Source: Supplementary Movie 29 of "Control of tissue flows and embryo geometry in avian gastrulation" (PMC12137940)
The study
The authors combine a physical model with live imaging of cultured chick embryos to ask how the embryo proper (central disc) and the surrounding extraembryonic tissue together affect embryo size and shape. Normally, cells at the outer edge of the extraembryonic tissue crawl on the vitelline membrane (epiboly).

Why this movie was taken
It accompanies a confinement experiment meant to interfere with epiboly while leaving the extraembryonic tissue in place. The inner face of the vitelline membrane around the embryo is cauterised with a soldering iron so that edge cells cannot adhere there. Bright-field, no fluorescent labels; up to about 16 embryos are imaged together. The frame is a 4 x 4 grid, one embryo per tile. There are no printed labels; the lower two rows (8 tiles), each with a dark ring around the embryo, are presumably the confined embryos, and the upper two rows (8 tiles) the unconfined controls. Embryo orientation differs between tiles. Frame interval, total duration and scale are not given.

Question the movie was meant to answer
How do the size, shape and development of the embryo and its surrounding tissue compare over time with and without confinement?

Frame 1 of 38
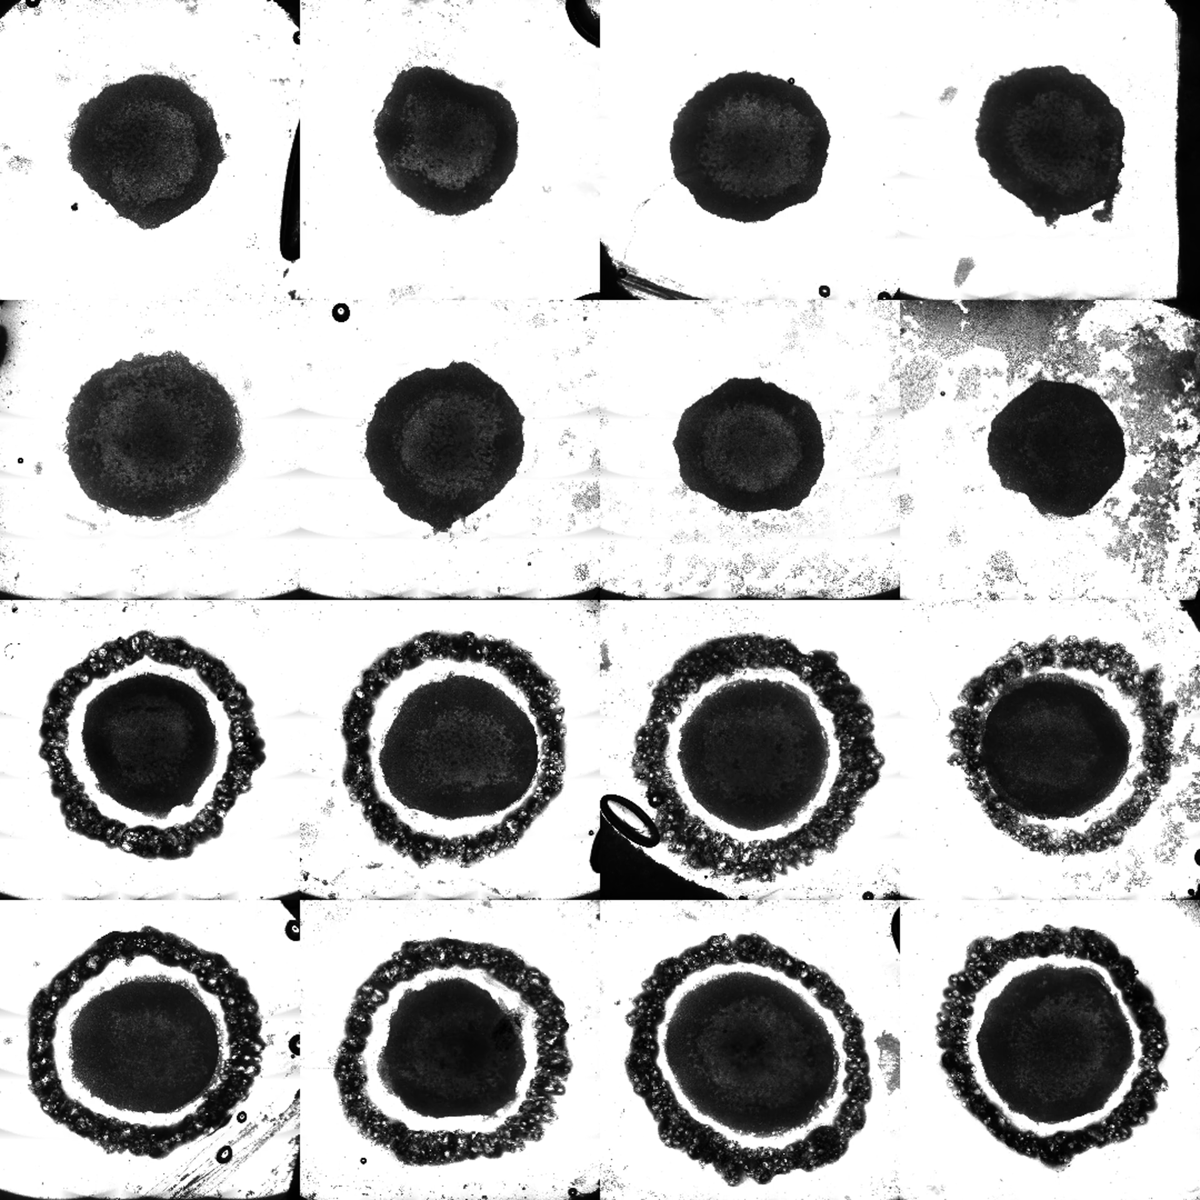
Each tile holds a chick blastoderm, an epithelial disc, at or near the start of gastrulation. Its central area pellucida, which contains the embryo proper, transmits more light than the surrounding area opaca, whose yolk-laden cells block it; this paler centre is clear in most unconfined embryos but faint in the confined ones and in one uniformly dark control. From other work, only a narrow band of cells at the outer margin of the area opaca grips the inner face of the vitelline membrane. These cells crawl outward, put the whole sheet under tension and spread it over the yolk. Meanwhile, a contractile ring at the margin of the embryo proper drives the tissue flows that form the primitive streak.

The experiment asks what happens when the edge cells lose their foothold. The mottled, dark annulus around each embryo in the lower two rows is presumably the cauterised membrane.

At this point no embryo shows a distinct streak, and the discs are compact and roughly round, with similar diameters in both groups. A clear strip of apparently intact membrane still separates most of each confined margin from the burn, so those edges probably have a short distance to crawl before the barrier can act. Size differences already present mean each embryo is best compared with its own starting state.

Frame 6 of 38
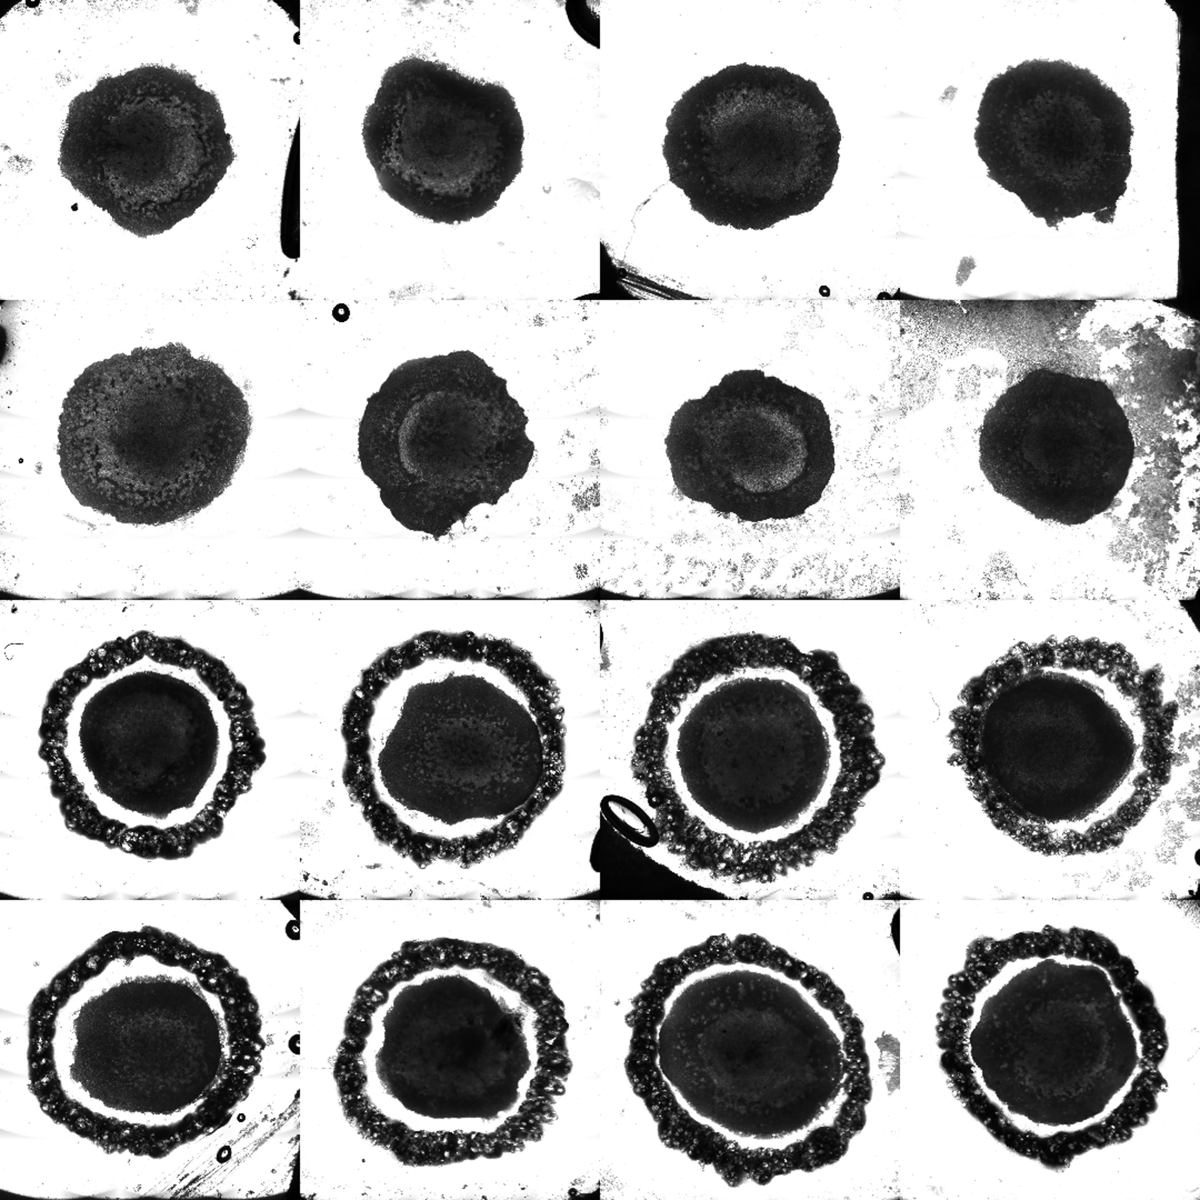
The unconfined blastoderms have begun epiboly: nearly all are roughly a tenth wider than at the start, and their edges have become lobed, as expected if some stretches of margin grip and crawl better than others. As the sheet spreads it probably thins, which would help explain why more light now passes, even through the initially dark control.

Their area pellucida is also becoming asymmetric. Several controls now have a pale crescent along one side of the embryo proper, with denser tissue at the centre and opposite side. This probably reflects early tissue flow, with cells thinning on one side and gathering on the other, but no streak is distinct yet.

Confined embryos spread less, from almost nothing to a few percent, most clearly in two of the lowest row. The earlier idea that a clear strip gives free room to crawl needs qualifying: most margins barely advance while still short of the visible burn. Adhesion there may be impaired by heat, or slow to start.

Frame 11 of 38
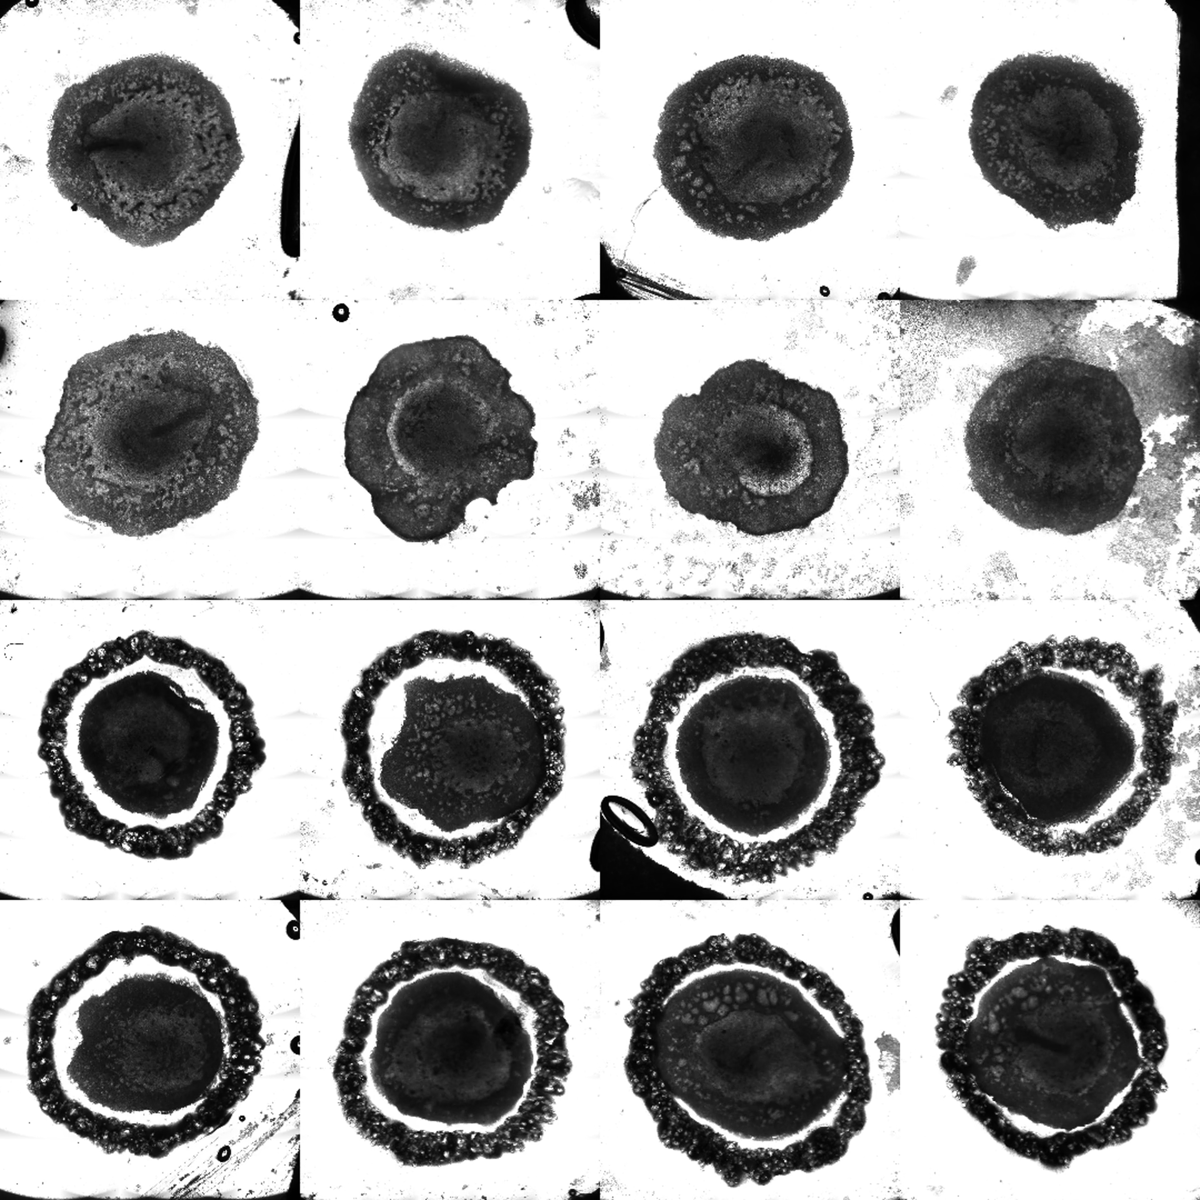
The primitive streak is now forming in the more advanced embryos of both groups, so a streak can begin even where epiboly is strongly limited. Cells have gathered into a dense bar in at least two controls, with fainter bars in others, and one confined embryo in the lowest row has an equally clear bar. In the first control the bar points toward the pale crescent, suggesting that the thinned crescent is the anterior side. This timing fits a flow driven within the embryo proper, though other embryos lag in both groups.

Unconfined blastoderms have widened by roughly another 10–15%, and their area opaca is more translucent, with pale patches where yolk-laden tissue has probably thinned or separated.

Confined discs gain far less: most widen by 2% or less, the sixth and eighth by about 4–6%. Some margins lose ground: two have deepening indentations, and another's edge has loosened or folded. Inward pull by the sheet's tension where grip fails is a likely cause; other blastoderms retract almost at once when their edges are freed (PMC11785533). Similar pale patches in the second, seventh and eighth confined embryos show that these do not require substantial spreading.

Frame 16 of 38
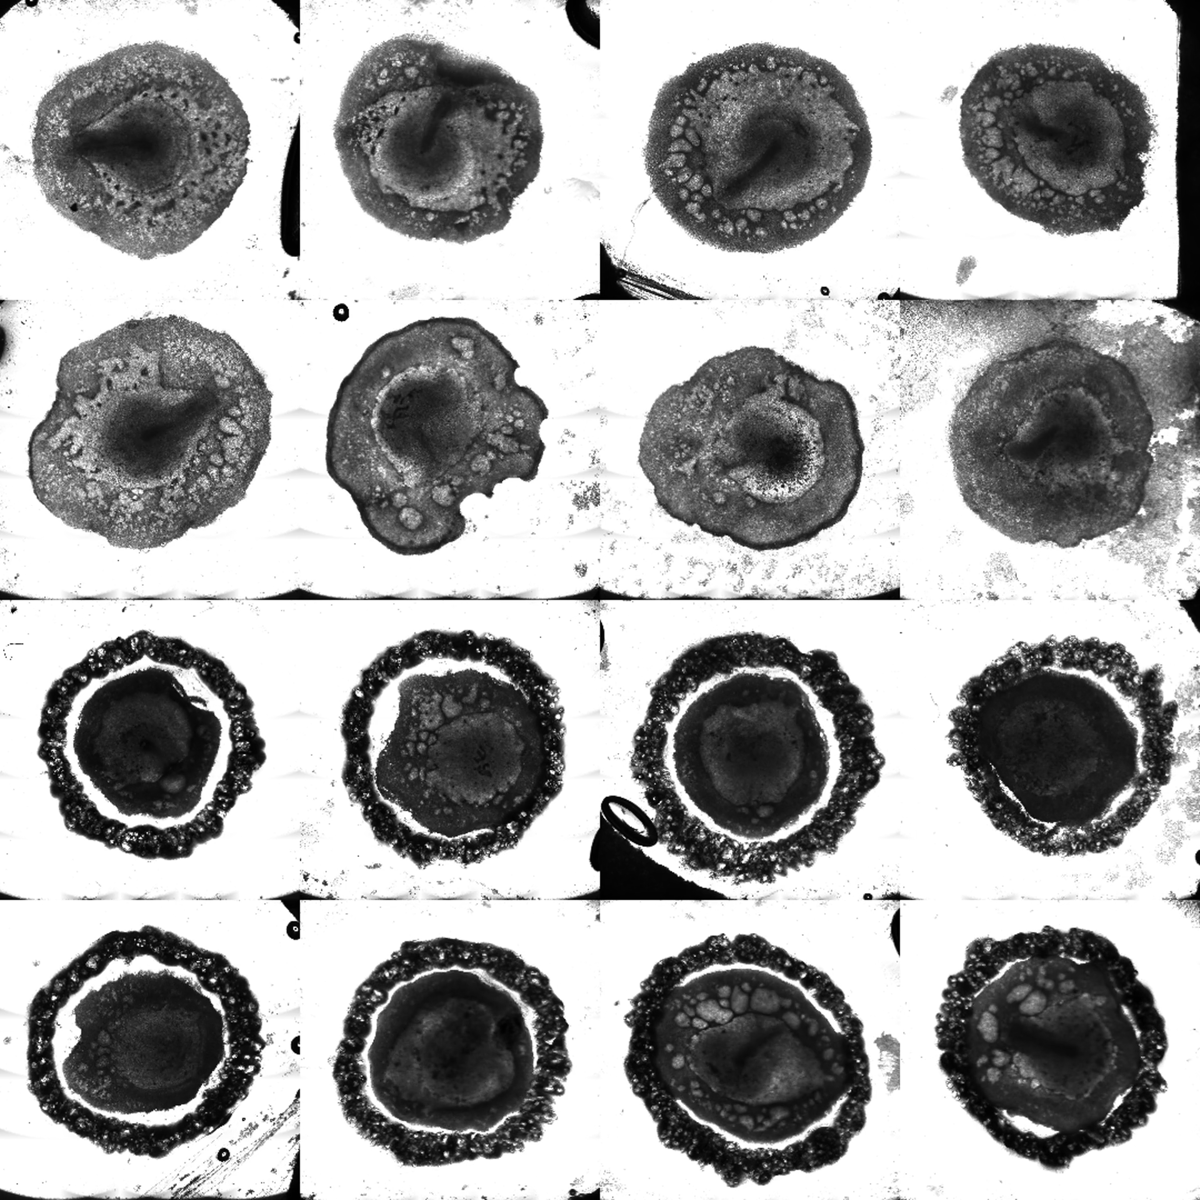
Streak formation has advanced in the controls: at least five of eight now have a dense bar or wedge, most running from one edge of the area pellucida toward its centre. In the first and fifth controls, the embryo proper is drawn to a point at the streak's base. This fits converging, elongating tissue flow, with the point marking posterior. Only two confined embryos, both in the lowest row, show a convincing streak. Confinement might slow the others, but their thicker, darker tissue could hide one, and they may have started younger.

The controls widened by about another 10–15%. In two, a dense rim stands out as the sheet behind it clears, probably the multilayered band of edge cells. The sixth control's margin is scalloped along one side: smooth notches have deepened between points that stayed put while the rest of the margin advanced. No tear was seen to start them, so stretches of edge there probably failed to grip.

Confined discs gain only a few percent, though some margins now reach the burn. Their pale patches still enlarge, some apparently merging, so this remodelling of the area opaca, perhaps fluid accumulation or yolk clearance, continues with little net spreading.

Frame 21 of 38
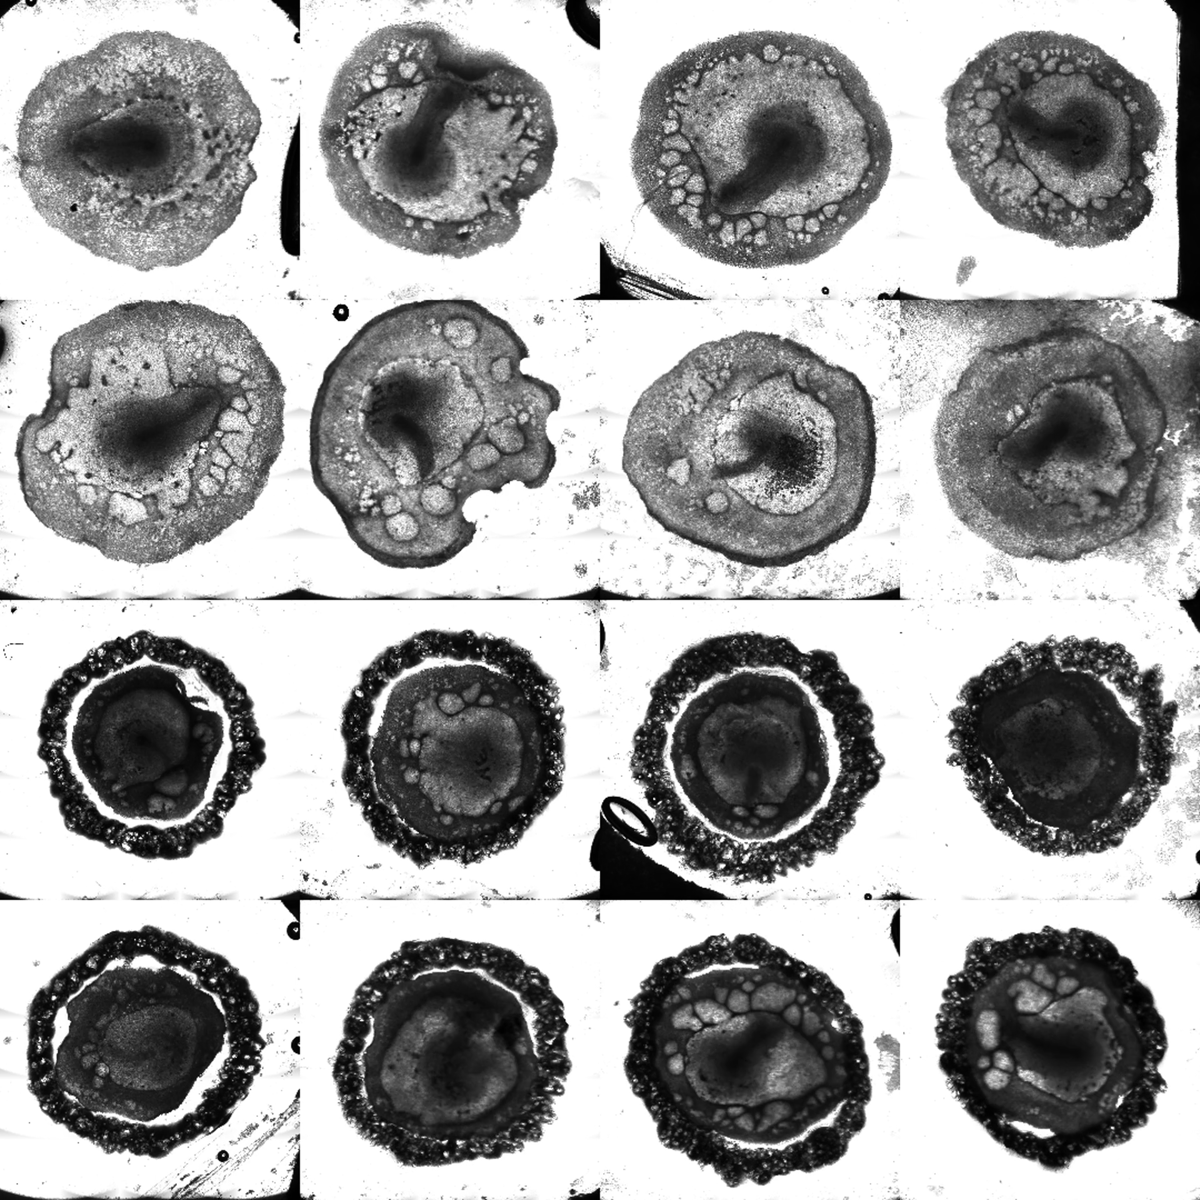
Gastrulation is moving ahead in both groups while their sizes diverge, so streak elongation does not need a freely spreading margin. In the sixth control, cells have gathered into a curved bar running to one edge of the area pellucida. The seventh and eighth show clearer bars too, so probably every control now has a streak. The third confined embryo has gained a short, dense bar reaching the edge of its area pellucida. This suggests that some confined embryos were late rather than blocked, though whether confinement caused the delay remains unclear.

Control edge cells keep crawling, widening their discs by roughly another 10–15%. Confined discs widen by only about 1–5%. The second and fifth gain most, as their indentations fill out, although a gap widens on the fifth's opposite side. Grip is probably patchy, letting the tensed sheet advance where it holds and retract where it slips.

In both groups, pale patches enlarge and press together, leaving thin dense strands between them. Local remodelling of the area opaca therefore continues under confinement.

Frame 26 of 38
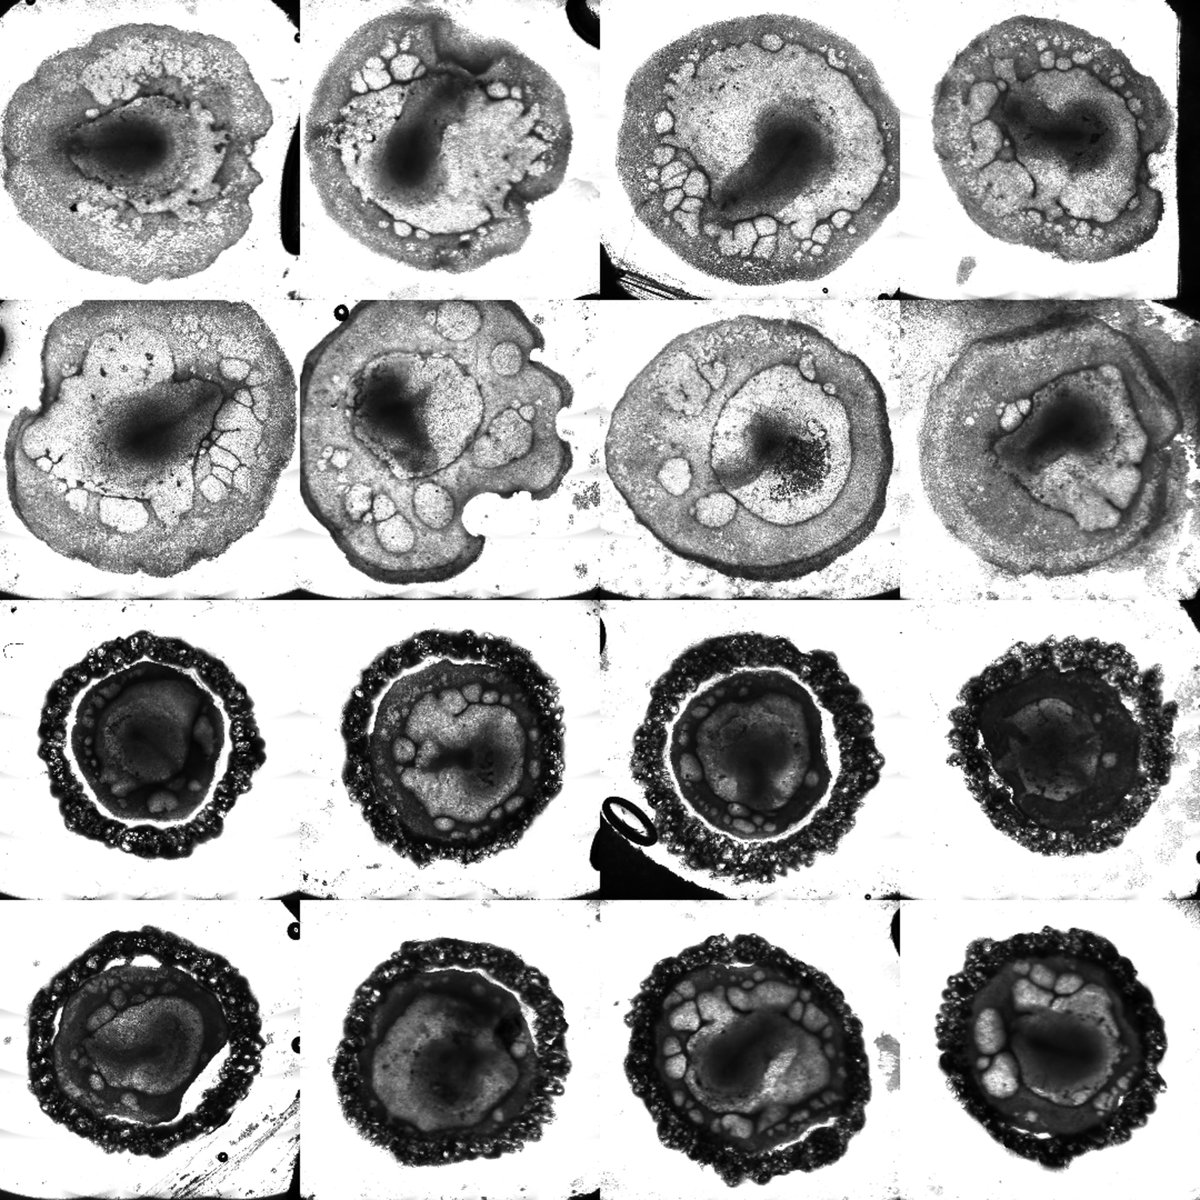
Streak formation is catching up in the confined group, which supports delay rather than a block. In the second confined embryo, cells have condensed into a short dense bar running inward from one side of the area pellucida. The first now has a fainter, oblique bar leading from its dense centre, and the fifth has gained a denser, more elongated centre that may be an early streak. In the sixth control, the curved bar has broadened into a wedge; ingressing mesoderm spreading sideways is one explanation, tissue folding another.

Control edge cells keep crawling and widen most discs by about another 10%; some now reach the limits of view, hiding further spread. The sixth control's marginal notches stay open as the margin on either side advances, so tension probably still pulls where grip is missing.

Confined spread is uneven. The first embryo's loosened edge rounds off as its disc widens by about 5%, while most of the sixth's margin is already at the burn and hardly moves. The fifth closes gaps on one side but keeps its large one opposite. Pale patches go on enlarging in both groups, some now bordering the area pellucida directly.

